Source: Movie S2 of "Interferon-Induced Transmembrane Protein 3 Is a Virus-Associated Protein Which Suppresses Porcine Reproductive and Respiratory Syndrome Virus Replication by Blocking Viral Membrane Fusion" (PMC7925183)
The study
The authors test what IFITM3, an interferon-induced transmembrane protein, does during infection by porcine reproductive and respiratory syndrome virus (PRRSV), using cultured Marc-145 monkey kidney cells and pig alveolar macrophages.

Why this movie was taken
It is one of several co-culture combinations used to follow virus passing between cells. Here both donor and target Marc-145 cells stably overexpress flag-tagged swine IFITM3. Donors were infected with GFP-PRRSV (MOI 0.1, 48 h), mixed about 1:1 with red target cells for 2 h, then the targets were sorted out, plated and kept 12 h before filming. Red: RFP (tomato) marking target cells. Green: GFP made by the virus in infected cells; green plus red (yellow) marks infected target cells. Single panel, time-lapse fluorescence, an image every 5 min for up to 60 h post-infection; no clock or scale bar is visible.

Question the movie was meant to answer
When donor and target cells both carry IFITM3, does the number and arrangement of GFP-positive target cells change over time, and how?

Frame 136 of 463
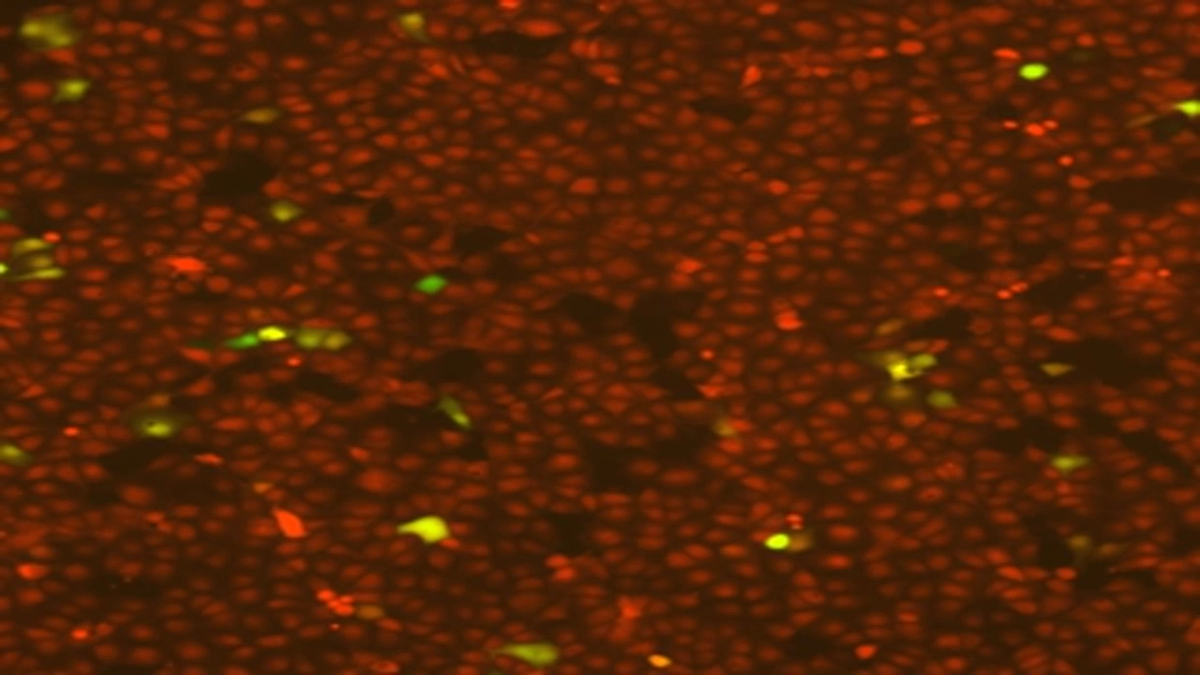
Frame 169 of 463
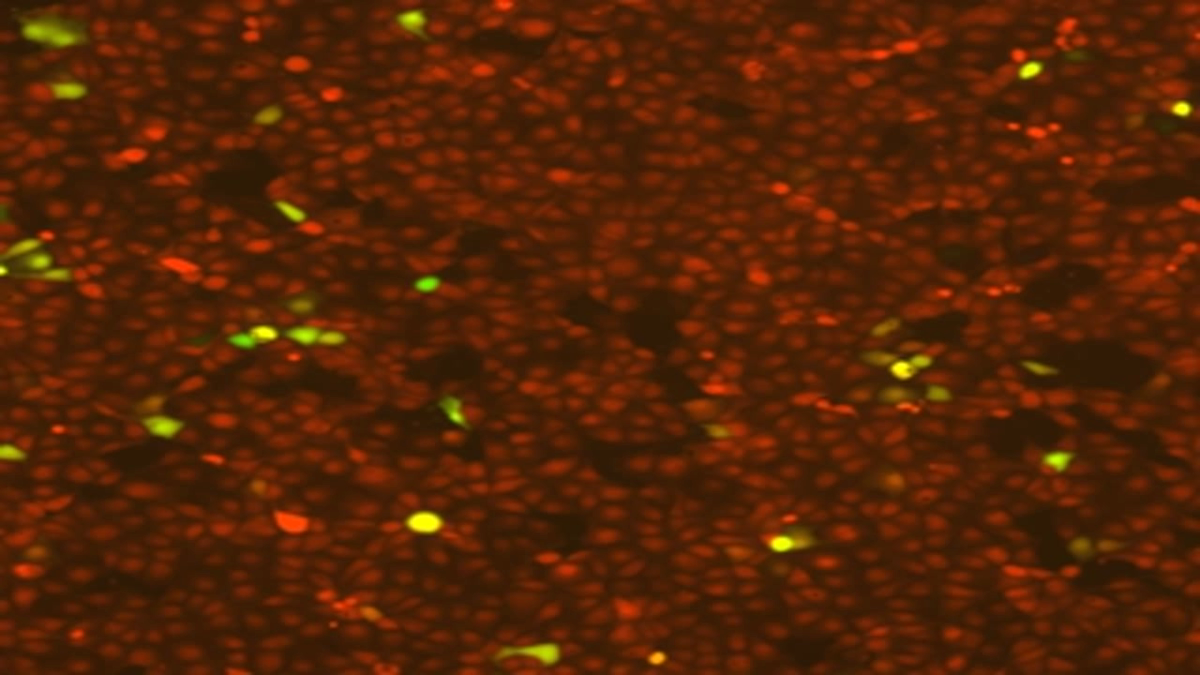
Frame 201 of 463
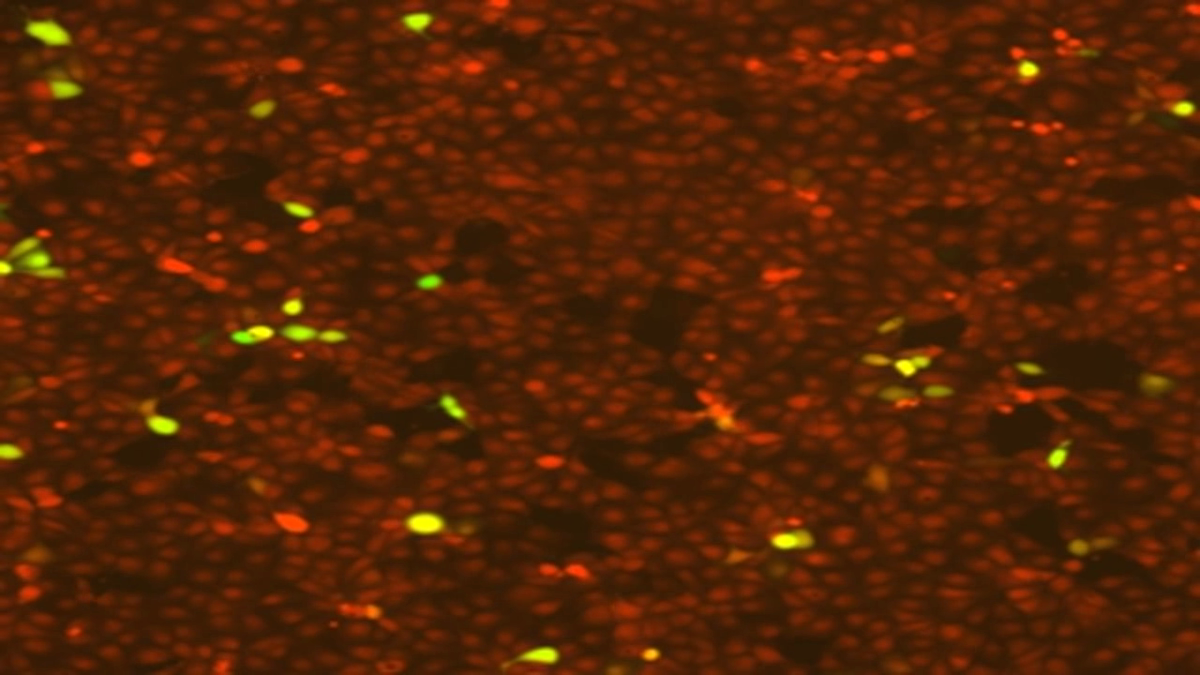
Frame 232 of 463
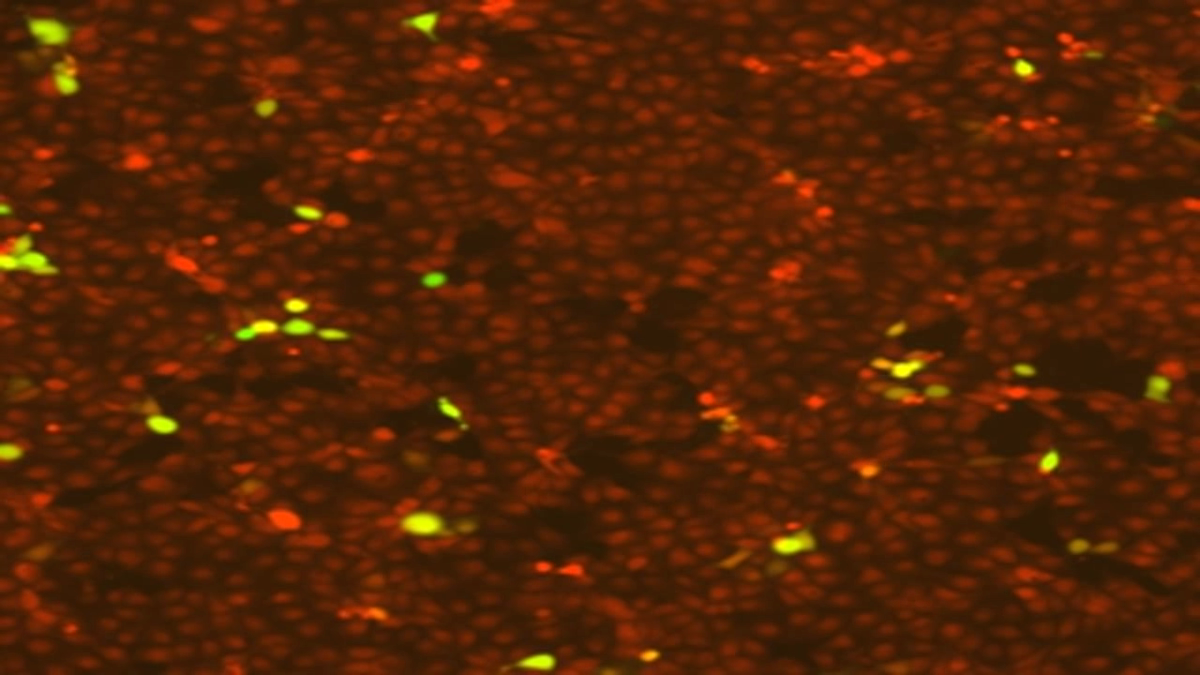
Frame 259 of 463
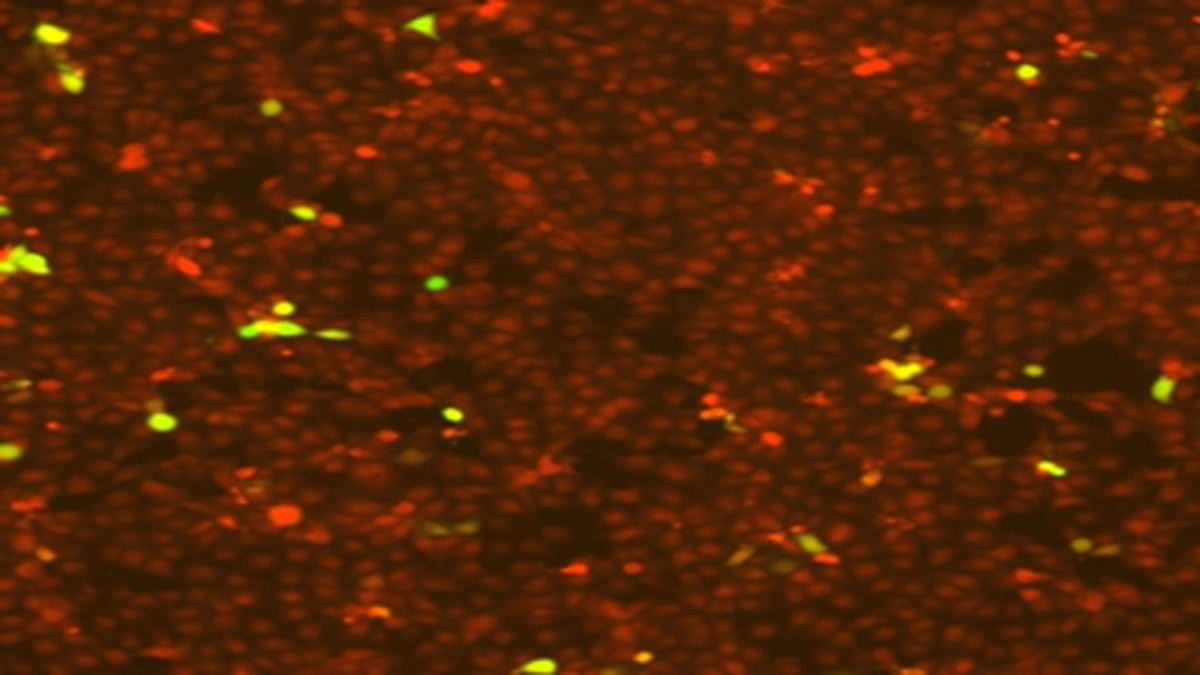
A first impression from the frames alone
Weak and strong infections seem to end differently: dim cells collapse into pieces, bright cells round up and persist. Frames: at least three targets stay dim and tomato-dominated for hours without reaching the brightness of other positives. One lies near the left border, one just above the large tomato-bright cell, and one lower near the left edge. All three are still spread at about frame 238. By frames 251-259 each is a small cluster of orange pieces, so the collapses fall within about 2 h although the cells are not touching. Bright positives in the same area instead became single smooth oval bodies, and several kept GFP for many hours. Inference: low viral expression may lead to apoptotic fragmentation, perhaps an aborted infection, while high expression suppresses fragmentation and ends in later swelling or lysis. IFITM3 could favour the low-expression fate by lowering the incoming dose. The close timing could reflect a common infection time or a shared signal such as interferon.

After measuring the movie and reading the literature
Dim infected cells shrivel; bright ones mostly stay smooth
In one field of virus-infected cells, those that made the viral marker slowly and weakly suddenly shrank into one or a few small dense bodies, while most cells that made it quickly and brightly became smooth ovals, of which about half then faded away or vanished.

The tests that would name the deaths, a caspase reporter and a membrane dye, cannot be run here, and sorting was not blind. What follows is an association in one field.

All three named dim cells collapse between about frames 246 and 259. Only the one above the tomato-bright cell stays in pieces, beside dying uninfected neighbours; the other two end as single small bodies.

Across the field I sorted 45 green cells: 15 condensed abruptly, 25 stayed or ended smooth, 5 were mixed. Fourteen of 15 collapsers but 1 of 25 smooth cells peaked below 60 units. Counting every mixed cell against the idea leaves AUC 0.91; dropping three contaminated tracks leaves 0.99. A measure without hand labels agrees but is weaker (rho -0.48).

Dimness is not just early death. Collapsers already rise slowly 20-30 frames after onset and collapse a median of 118 frames after it. They also turn green later, so late infection was the main rival. Matched on onset, the difference in rise remains (7 against 17 cells, AUC 0.97; permutation within onset terciles p=1e-4). These groups are small, and stress, cell cycle or interferon response remain untested.

Where neighbours do not intrude, green is roughly kept or rises through collapse while area shrinks, as in a condensing cell. Of 25 smooth cells, 10 fall below 30% of peak by the end and three more vanish by eye; five dated losses take about 2-6 frames. Apoptosis and lysis are fitting names but inferred.

Several results go against the wider reading. Green loss as such does not follow brightness. Dim cell 34 stays smooth; bright cells 13 and 14 break up or smear; bright cells 10 and 15 condense into one smooth body. The collapse times are no tighter than chance (p=0.29 or 0.59), so a shared signal is unsupported. In the vector movie the label-free link is weak (rho -0.27 and -0.31) or absent (+0.05), depending on the seed frame, although the same measure finds it in the main movie at that resolution (-0.50). Crowding and shorter follow-up may explain this, so neither generality nor a role for IFITM3 can be claimed.

The passages, Fig. 10 and supplement checked in the source paper measure spread, not fate. PRRSV is known to delay and then trigger apoptosis in this line (PMC4911139). New here is the single-cell link between speed of expression and form of collapse, which needs blind scoring and death probes.

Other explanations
1. Late, second-round infection. For: collapsers turn green later (12 clean cells v 22, AUC 0.78, p=0.009) and GFP-negative condensations become commoner with time. Against: the brightness difference survives matching on onset. About 20% as the main cause. Other cell-state differences (stress, cell cycle, interferon response) that both slow expression and favour death: untested, about 35%.
2. Death truncates GFP. Against: rise is already slow 20-30 frames after onset and the median lag to collapse is 118 frames in the 12 clean cells. About 5%.
3. Background or bystander death. For: about 84 GFP-negative condensations, and red neighbours die beside cells 31, 33 and B. Against: about 37 of 133 events fall at dim GFP sites although such cells are a few per cent of about 1,142 (rough counts). About 15%.
4. Out-of-focus bright cells. Against: integrated green is low too (5,000-14,000 against mostly above 20,000) and neighbours are sharp. About 3%.
5. Red bleed-through. Against: crosstalk was subtracted; the tomato-bright cell spans -5 to +7 units against 22 or more. About 3%.
6. Common signal synchronising collapse. Not supported: events run from frame 184 to 382; densest 10-frame window p=0.29 (all 15) and 0.59 (12 clean).
7. Saturation artefact hiding condensation in bright cells. Partly true for the label-free red measure; it cannot make the dim cells collapse. Could weaken the contrast; about 10% that it creates most of it.

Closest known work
Nearest: PMC4911139 (opened, passages): PRRSV delays apoptosis early and triggers it late in MARC-145 cells. Same cell line and virus; population blots. Left as new: the link, in tracked single cells, between speed of viral reporter rise and the later form of collapse.
PMC8100109 (opened, passages): single-cell GFP-poliovirus traces with slope, maximum and lysis time, lysis read as GFP loss. Same readout; different virus; no condensing class in the passages read.
PMC13285190 (opened, passages): in PRRSV-1-infected dendritic cells apoptosis is rare in infected cells early and mostly in N-negative bystanders by 48 h; fixed time points, other cells.
PMC6219034 (opened, passages): PRRSV induces apoptosis in MARC-145 cells; population assay.
PMC3720278, PMC7821682, PMC3185536: search abstracts only, not opened.
No paper with the same single-cell link was found; the search covers open titles and abstracts only.

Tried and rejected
Repeated frames, drift: none after frame 4. Out-of-focus cells, bleed-through, truncation by death: rejected as main causes. Late infection as the sole cause: not enough after onset matching. Synchrony: none beyond chance. Green loss as a marker of bright fate: no correlation. IFITM3 specificity: cannot be decided; the vector link is weaker and start-dependent. Automatic event dating by green sharpness misfired near bright neighbours, so events were dated by eye. Automatic condensation counts are approximate.

